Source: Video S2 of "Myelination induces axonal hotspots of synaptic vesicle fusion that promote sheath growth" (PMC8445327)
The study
The authors image synaptic vesicle fusion along single spinal cord axons in living zebrafish larvae and ask how it relates to myelination of those axons.

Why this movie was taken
To check what the reporter SypHy detects. SypHy is synaptophysin fused to four pH-sensitive pHluorins, quenched inside acidic vesicles and fluorescent when vesicles fuse; some sits on the plasma membrane and outlines the cell. This reticulospinal neuron, at 4 days postfertilization, also expresses BoNTB-mCherry (not shown), a toxin that cleaves synaptobrevin-2, a vesicle protein needed for exocytosis. Top: raw fluorescence (F). Bottom: ΔF/F, change relative to average intensity. Both are pseudocoloured. The long horizontal line is the main axon; the branches are collaterals, which carry presynaptic terminals. Dorsal is probably up. Imaging was about 1 Hz; clock in min:sec; no scale given. Arrowheads mark annotated event positions.

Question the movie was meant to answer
Does SypHy fluorescence change over time in a neuron expressing BoNTB, and if so, where and how often?

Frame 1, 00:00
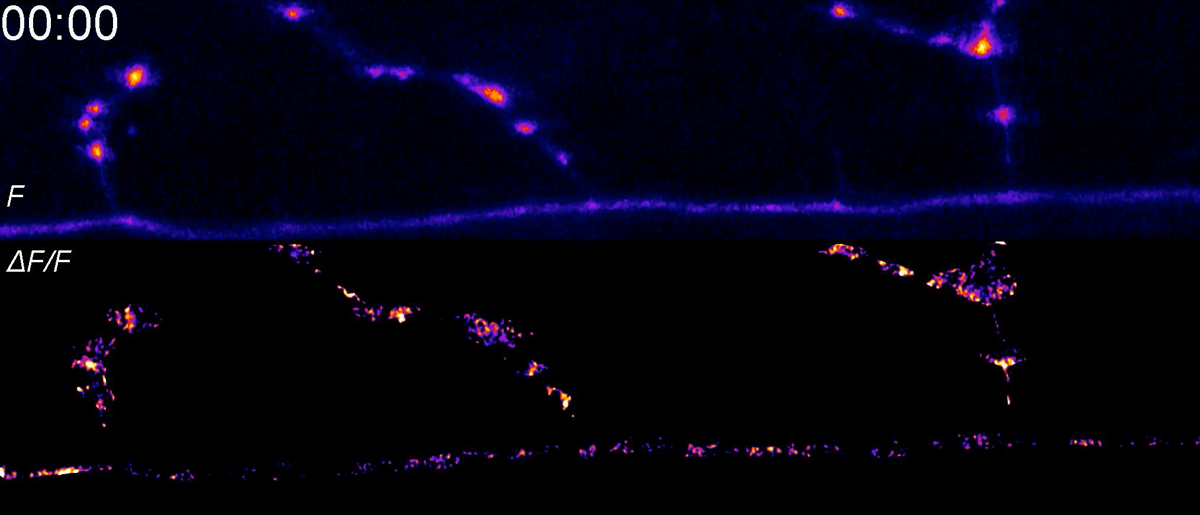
A reticulospinal neuron sends its axon from the brainstem down the spinal cord, and here the main axon gives off collaterals strung with swellings, probably presynaptic boutons. Normally, an action potential opens calcium channels, and synaptobrevin-2 on the vesicle zippers with syntaxin and SNAP-25 on the plasma membrane to drive fusion. Fusion exposes SypHy in the vesicle lumen to neutral extracellular pH, so it brightens; as known from other synapses, endocytosis and reacidification then quench it over seconds or longer. BoNTB cuts synaptobrevin-2, so the experiment asks whether brightening still occurs without this SNARE. If the toxin works and SypHy reports fusion, events should become rare.

At this moment the neuron shows its resting distribution of reporter. SypHy is concentrated in the collateral swellings and dim but continuous along the axon, which fits synaptic enrichment plus some protein on the surface membrane. A bright bouton is therefore not a releasing bouton: its signal probably combines surface SypHy with incompletely quenched vesicles. The ΔF/F signal is scattered as fine speckle over boutons and axon alike, more like noise or slight movement than fusion, and no event is marked. One frame cannot show whether release is blocked.

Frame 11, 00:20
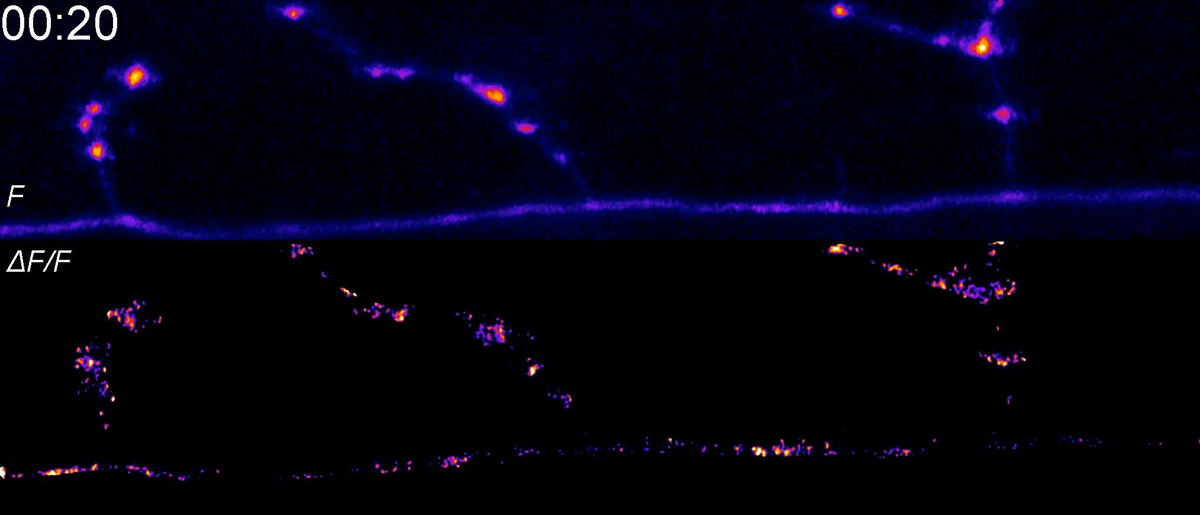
The neuron shows no clear fusion event in these 20 seconds. Each collateral swelling keeps its SypHy level, and none brightens abruptly and then decays, as a bouton would if a burst of vesicles fused and their SypHy was requenched. This is what cleaved synaptobrevin-2 would produce, with vesicles able to gather at terminals but not fuse. Silence is not yet proof, because the neuron may simply not be firing, and single-vesicle fusions could be lost in the noise.

One stretch of main axon, near the base of a faint collateral, is slightly brighter in ΔF/F in the last few seconds. It was speckled from the start, barely changes in raw fluorescence and is unmarked, so I would not call it fusion.

The earlier note treated all the speckle as noise or movement, but some spots persist and many collateral regions slowly fade, which probably reflects bleaching or slow drift against the movie average.

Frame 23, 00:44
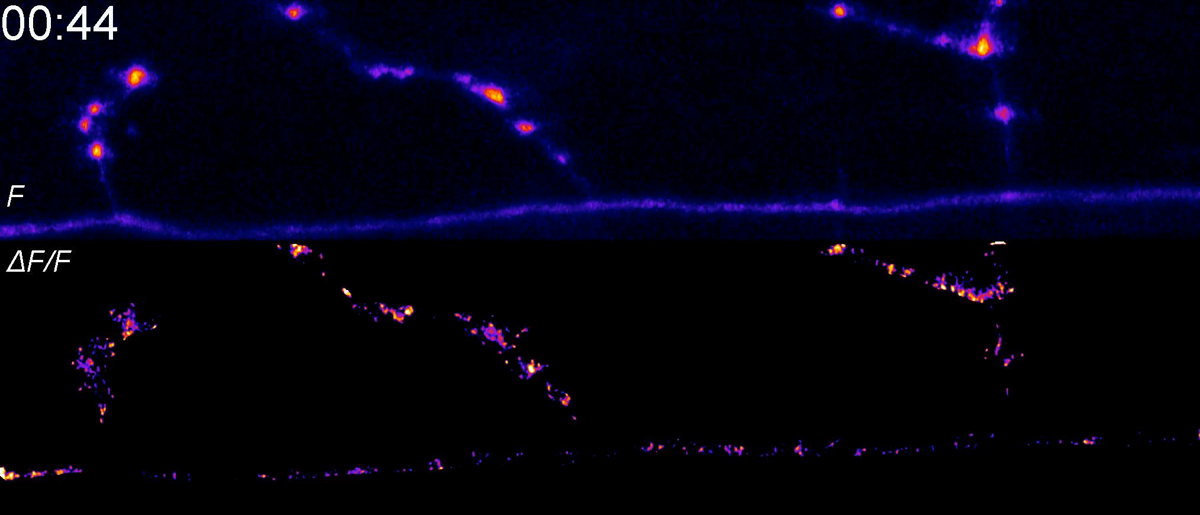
The neuron stays quiet through 44 seconds. No collateral bouton shows an abrupt rise in SypHy followed by decay, and no event is marked. The lower swelling on the rightmost collateral loses and regains ΔF/F between neighbouring time points while its raw signal holds steady, so this is flicker rather than vesicles fusing and requenching.

The stretch of main axon that was slightly brighter at 00:20 has faded unevenly over the interval. Fused SypHy would also dim as vesicles are retrieved and reacidified, but this stretch never had a sharp, localised onset, so small movement or focus drift is more likely. A faint spot at the base of the nearby short collateral is slightly more distinct, but too weakly to count as fusion.

The longer silence fits synaptobrevin-2 cleavage somewhat better, but without knowing whether the neuron fired, low activity remains an alternative.

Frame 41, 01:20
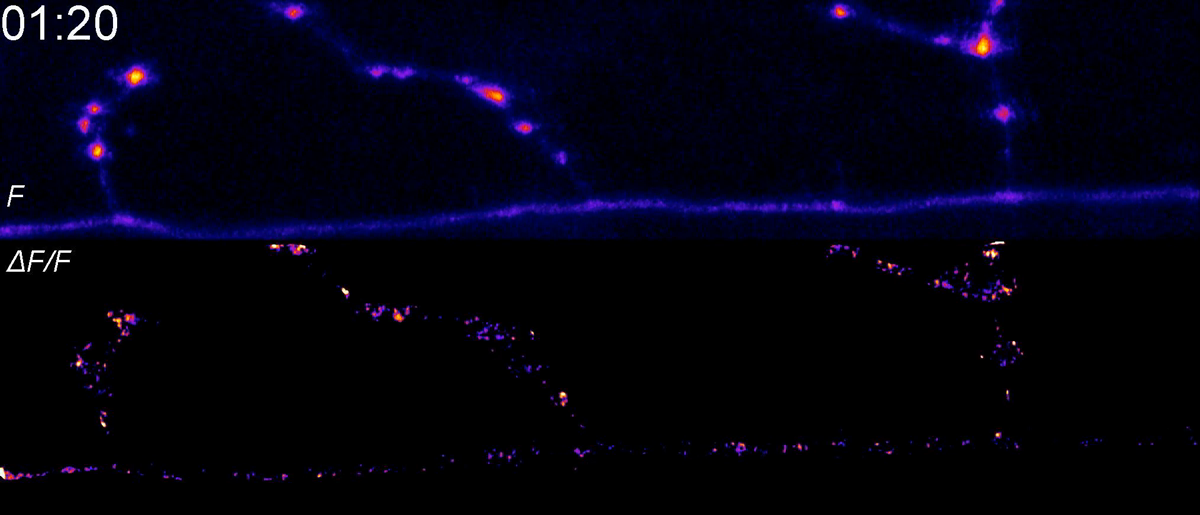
The neuron still shows no convincing vesicle fusion, although its main axon changes abruptly once. Around 01:02, the stretch between the middle and rightmost collaterals brightens in ΔF/F along both edges while its raw outline becomes broader and uneven, and the bump at the base of the short collateral blurs away. By 01:08 the outline and the bump are back. SypHy exposed by fusion should brighten from a focal site and fade as vesicles reacidify, not light up two long margins around a little-changed core. The axon was therefore probably displaced briefly, perhaps by a tissue twitch during the scan, which says nothing about whether this neuron fired.

Collateral boutons keep their raw SypHy level. Their ΔF/F speckle flickers and mostly weakens, consistent with slow bleaching, and the spot at the short collateral's base comes and goes without a sustained rise. With no marked event, the silence over 80 seconds remains compatible with synaptobrevin-2 cleavage, or with low activity.

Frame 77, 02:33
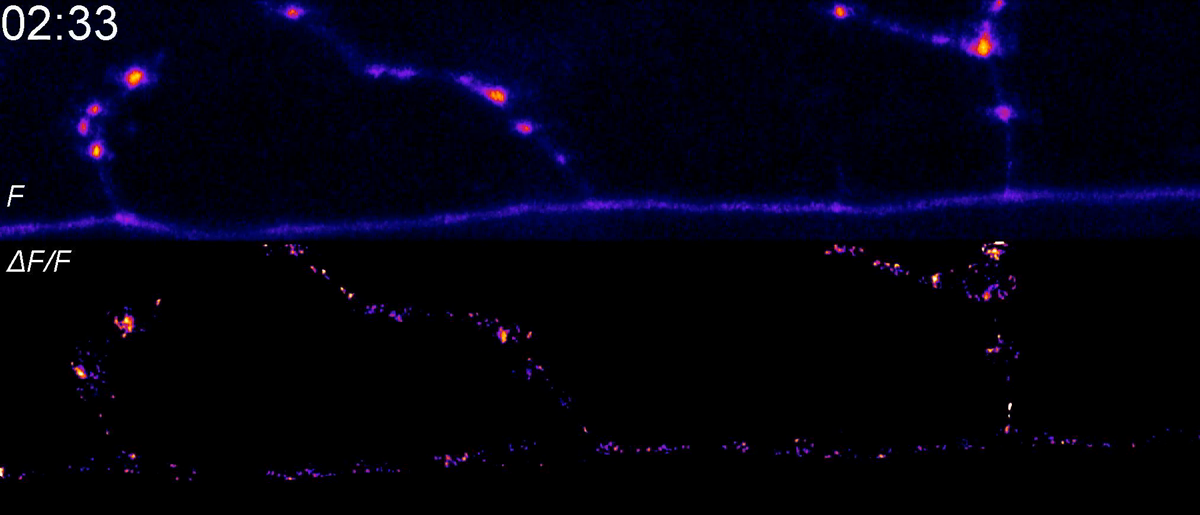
The neuron still shows no clear vesicle fusion after two and a half minutes, but the leftmost collateral changes slowly. From about 01:57, ΔF/F in its uppermost bouton becomes more compact and somewhat stronger, and stays so to 02:33. A patch lower in the same collateral also strengthens, though it shifts position. Neither has a sharp onset followed by decay, raw SypHy barely changes, and neither is marked.

Synchronous fusion should raise SypHy within a frame or two, so a gradual rise over tens of seconds more likely reflects a slight tilt or focus shift. Slow delivery of SypHy to the surface, or weaker vesicle acidification, cannot be excluded. The middle collateral's uppermost bouton weakens meanwhile, so bleaching alone, which I favoured earlier, does not explain these slow trends.

The bright spot in a middle-collateral bouton at 02:33 is too brief to judge. The continued lack of abrupt events fits synaptobrevin-2 cleavage, but this neuron's firing remains unknown.

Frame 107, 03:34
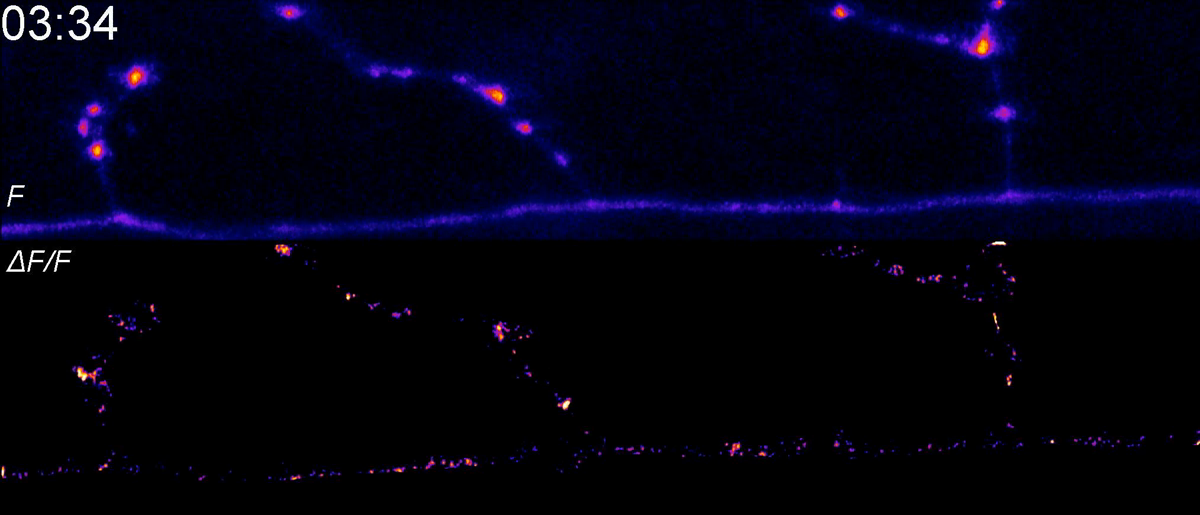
The neuron now carries SypHy outward into its middle collateral. Around 02:47 a small ΔF/F spot leaves the branch point on the main axon, climbs the stem, and reaches the lowest bouton by about 02:55. That bouton's ΔF/F then varies and becomes stronger by 03:34. Fusion brightens one site, whereas this spot occupies successive positions, so it is probably a vesicle precursor or endosome whose SypHy is not fully quenched, drawn outward by a kinesin. Its identity and motor are not shown, it is very faint in raw SypHy, and it carries no arrowhead.

On the side branch of the rightmost collateral, a small varicosity peaks in ΔF/F around 02:43, then fades unevenly towards speckle by 03:34. Its raw SypHy hardly changes, so slight movement is more likely than a rare fusion that escaped the toxin. The middle collateral's uppermost bouton also gains ΔF/F, but it has shifted slightly outward along the branch.

The leftmost collateral's uppermost bouton has lost its earlier gain by 02:53, which makes sustained SypHy delivery to its surface less likely. Moving reporter without abrupt brightening fits synaptobrevin-2 cleavage that spares transport, without excluding low firing.

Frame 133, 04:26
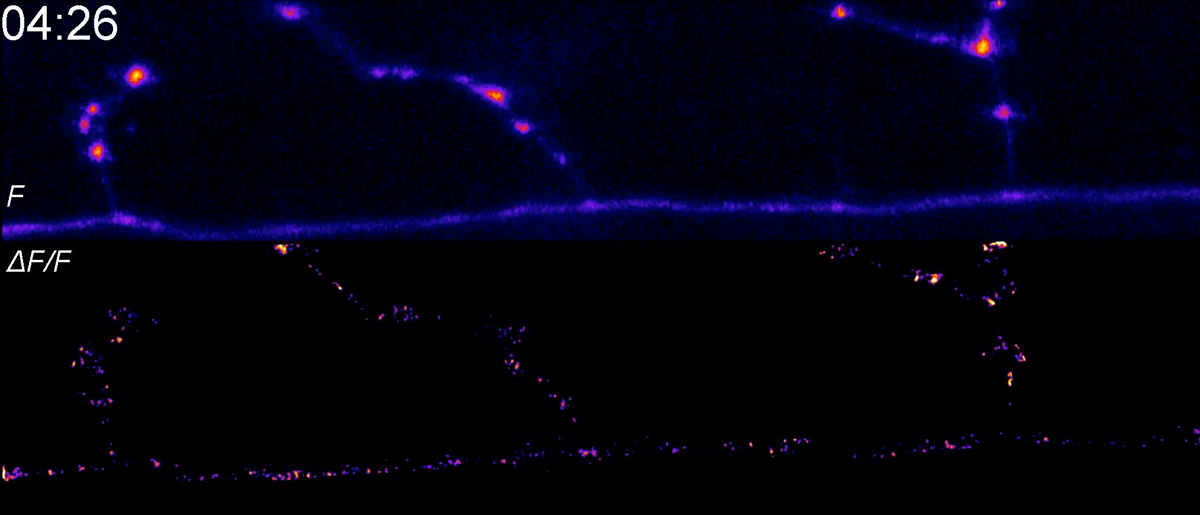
The neuron moves SypHy puncta in both directions along its collaterals, still without a marked fusion. In the middle collateral, the spot at the lowest bouton moves on outward around 03:42 and can be followed faintly along the branch until about 03:50. In the leftmost collateral, a spot just below the lowest bouton at 03:40 runs down the stem and is close to the main axon by about 04:00. The raw boutons on that collateral barely move, so displacement of the branch does not explain the run. Both spots probably mark carriers with incompletely acidified lumens, driven outward by kinesin and inward by dynein, although neither cargo nor motor is shown. Such transport should not need synaptobrevin-2, so it can continue while fusion is blocked.

The lower patch on the leftmost collateral fades by 03:52 without a fusion-like onset. The bump at the base of the short collateral weakens in raw SypHy and is nearly gone by 04:26, probably leaving focus. Two spots on the rightmost collateral's side branch are brighter at 04:26, too briefly to judge.

With no marked event, the neuron still fits synaptobrevin-2 cleavage, but low firing remains possible.

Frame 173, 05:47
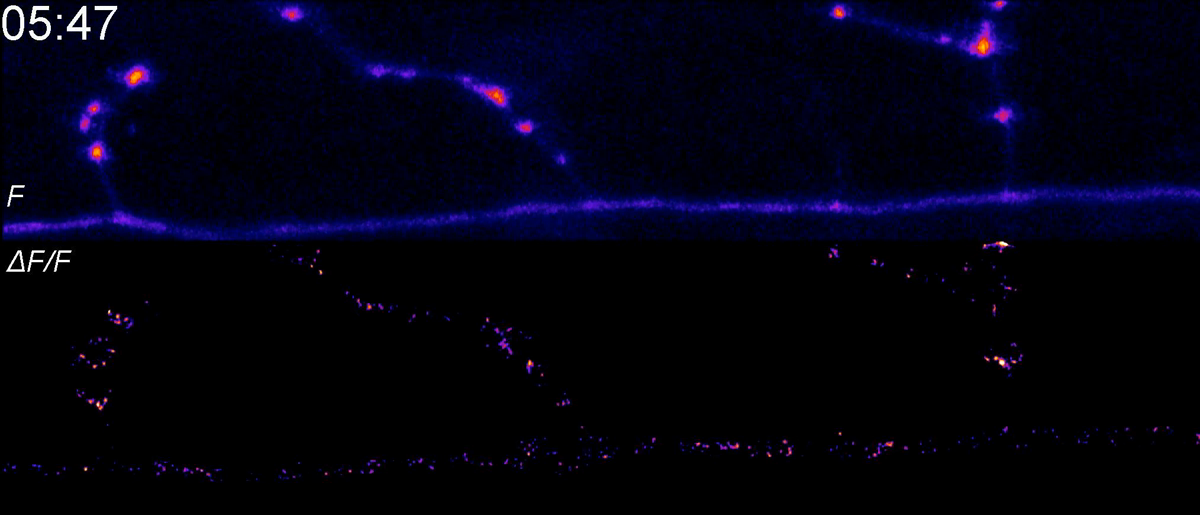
The neuron still shows no convincing vesicle fusion after nearly six minutes. The most compact gain lies on the rightmost collateral, just on the axon side of its largest bouton: a ΔF/F spot is clear from about 04:33, persists past 05:07 and is faint by 05:27. A fusion that escaped BoNTB with slow requenching could look like this, but raw SypHy barely changes and no arrowhead marks it. A slight shift of the bouton's edge or a stalled carrier is at least as likely.

In the middle of the leftmost collateral, ΔF/F strengthens by 05:07. By 05:21 the strongest spot lies on the side nearer the axon's collateral stem, and by 05:33 the patch has mostly faded while raw SypHy stays steady. This change of place suits a small shift of the branch better than fusion.

The lower swelling of the rightmost collateral gains ΔF/F along its lower margin by 05:47. Its raw outline has moved slightly toward the main axon, so displacement explains this better than release.

The bump at the short collateral's base is visible again, supporting a focus change. Synaptobrevin-2 cleavage remains a good explanation, but this neuron's firing is still unknown.

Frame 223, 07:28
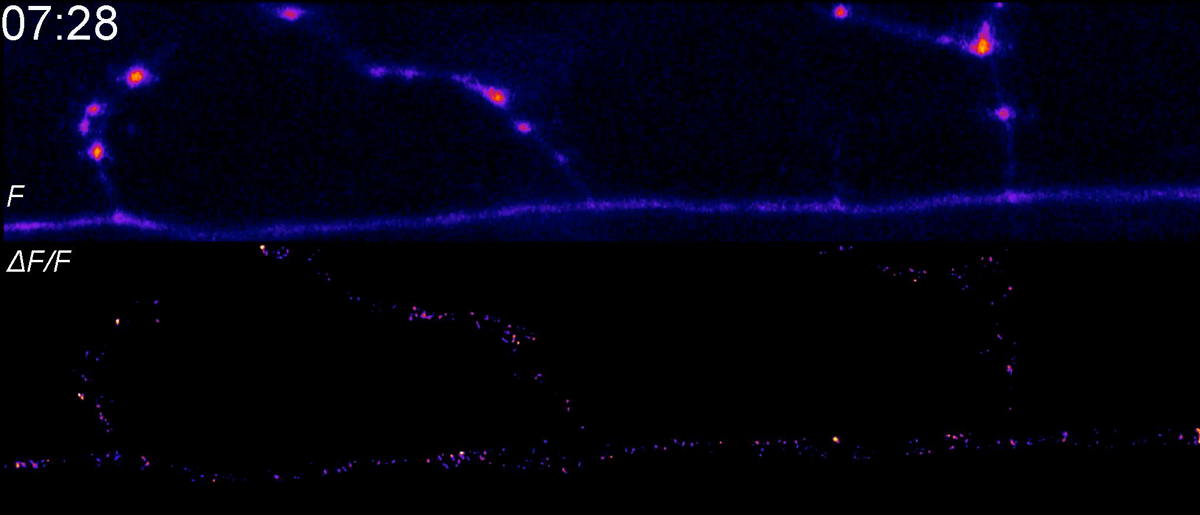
The neuron still shows no convincing vesicle fusion, but a few sites brighten more compactly. The strongest lies just beyond the middle collateral's uppermost bouton, at the edge of the view, where a ΔF/F spot is present from about 06:13 and still detectable at 07:28. A weaker spot on a dim stretch of the rightmost collateral's side branch appears by 06:37, stays in place through 06:54 and is back to speckle by 07:28. Rare fusion followed by slow retrieval and reacidification could look like either, but raw SypHy barely changes and no arrowhead marks them.

The far end of the leftmost collateral and the base of the short collateral also brighten around 06:37. A burst of firing could recruit release at several sites together, yet the large boutons do not join in, and the short collateral's stem becomes easier to see in raw SypHy. A slight shift in focus is therefore more likely. The basal spot is strongest at 07:12 and smaller by 07:28.

The lower swelling of the rightmost collateral gradually loses its earlier gain, consistent with the displacement I proposed. Synaptobrevin-2 cleavage remains a good explanation for the near-silence, with low firing not excluded.

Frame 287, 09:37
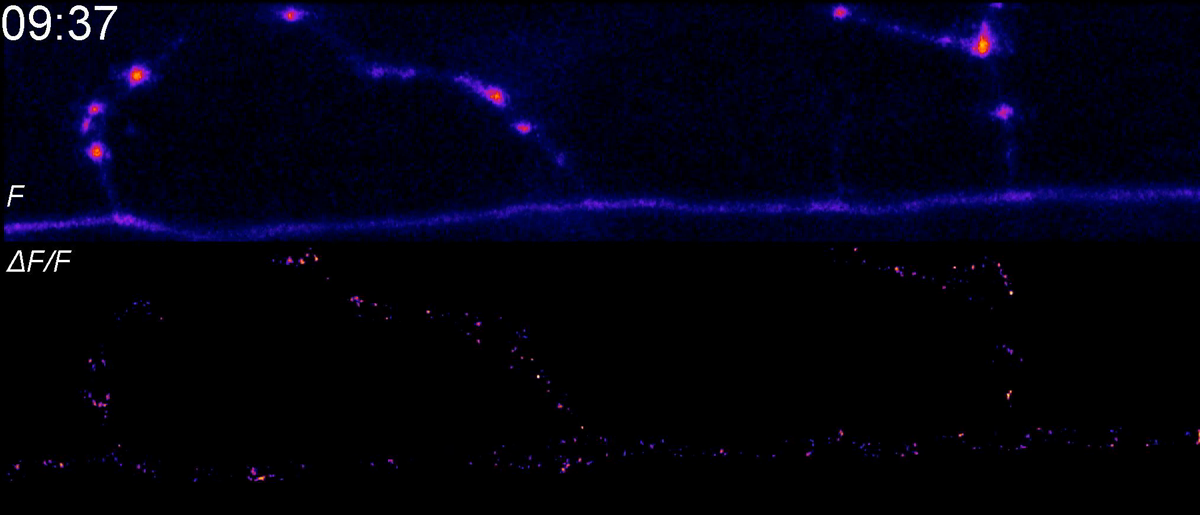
The neuron shows no convincing vesicle fusion after more than nine and a half minutes, and no arrowhead marks an event. Its large boutons continue to dim gradually, down by roughly a fifth to a third of their starting display brightness, without a step up at any of them. Bleaching is the simplest cause, with focus drift possible. On the middle collateral, ΔF/F beside the largest bouton is raised at 07:50, sparse by 08:33, raised again at 08:55 and scattered by 09:37, which is flicker rather than one rise followed by requenching. The stem of the rightmost collateral also gains spots, brightest near its base at 09:15, but they shift position and have weakened by 09:37. Brief spots appear on the leftmost collateral's stem around 08:05 and again nearer the axon around 09:00; I cannot link them into one moving carrier.

The axon's persistent SypHy outline does not contradict a working toxin. Surface protein probably arrived before synaptobrevin-2 was fully cleaved, or through carriers using toxin-resistant SNAREs such as VAMP7. In other zebrafish reticulospinal axons, BoNT/B likewise suppresses SypHy exocytosis hotspots but leaves a few visible spots (PMC6739339). Attributing the silence here to BoNTB still needs toxin-free neurons.

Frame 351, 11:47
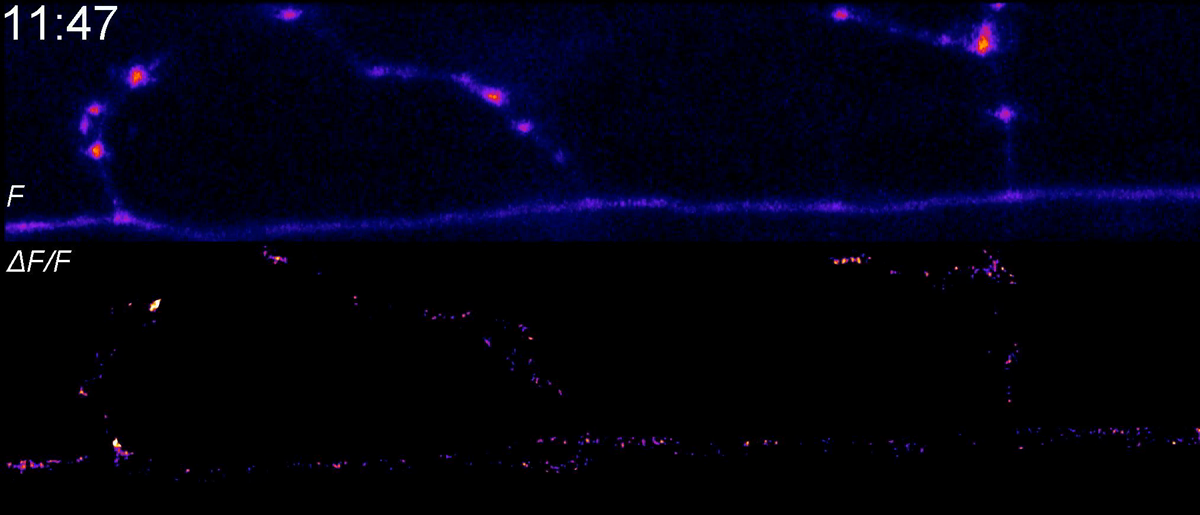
The neuron now shows its strongest sustained SypHy gains since the opening minutes, both on the leftmost collateral, but neither follows a clear fusion time course. At the collateral's base, ΔF/F is faint at 09:59, compact by 10:20, strongest around 10:42 and still raised at 11:47, while the raw junction becomes slightly more peaked. Beyond the uppermost bouton, a second spot emerges by 11:04, is bright by 11:24 and persists at 11:47, where the raw signal extends a little farther along the branch.

Fusion that escaped BoNTB, with slow retrieval, cannot be excluded, and the persistence alone does not argue against it. However, the rises span tens of seconds and no arrowhead marks either site, whereas the clearest marked events in the toxin-free companion movie step up within one time point. SypHy carriers pausing at the branch point and near the distal end, or slight branch displacement, are more likely; a brief mid-collateral spot at 10:42 is too isolated to show a carrier travelling between them.

The short collateral's stem nearly disappears by 11:47, which favours some focus change. The boutons of the leftmost collateral change little meanwhile, while the largest bouton of the rightmost collateral keeps dimming. Evoked release still looks absent, though firing remains unknown.

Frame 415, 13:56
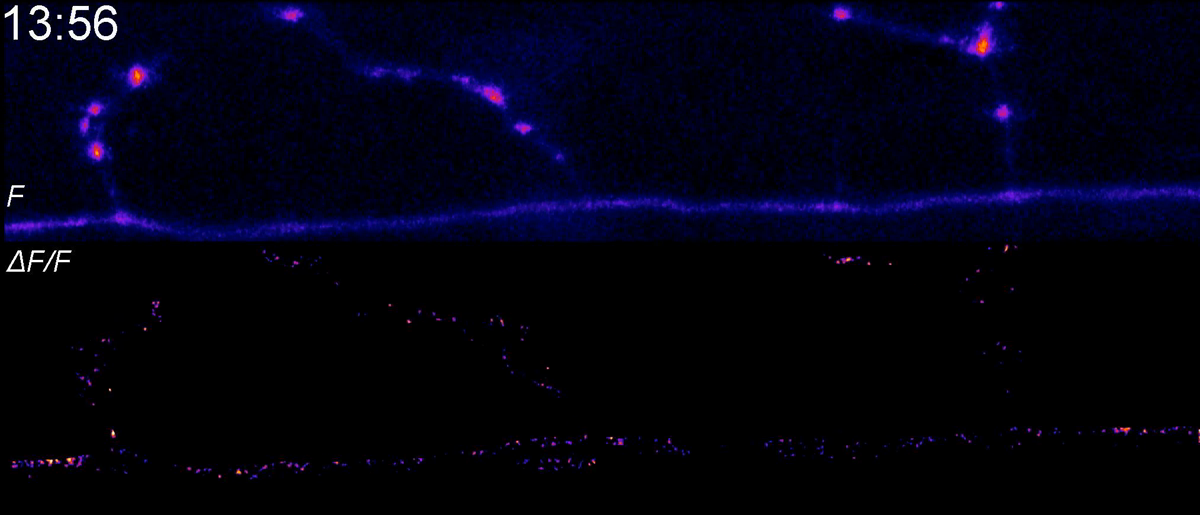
The neuron loses both local SypHy gains on its leftmost collateral, at very different rates and without any marked event. The distal gain, beyond the uppermost bouton, is already spread out and weaker by 12:09 and down to speckle by 12:29, with only a small spot at 13:34. The gain at the collateral's base stays strong through 12:51, divides into two spots along the stem by 13:13, one farther from the main axon, and shrinks to a dot by 13:56.

The slow onset and the later division fit poorly with one site of fusion and requenching. Persistence alone is a weaker argument, because a marked event on a collateral of the toxin-free companion neuron stays raised for more than a minute. A SypHy carrier stalled at the branch point and then breaking up or partly moving outward is possible, as is a slow local shift of the stem. The short collateral's stem reappears by 12:29 while the basal gain persists, so the shared focus change I favoured explains this site less well.

The largest boutons of the middle and rightmost collaterals are now roughly 40% dimmer than at the start, a gradual loss with no upward steps. The absence of abrupt release is still consistent with synaptobrevin-2 cleavage, though firing remains unknown.

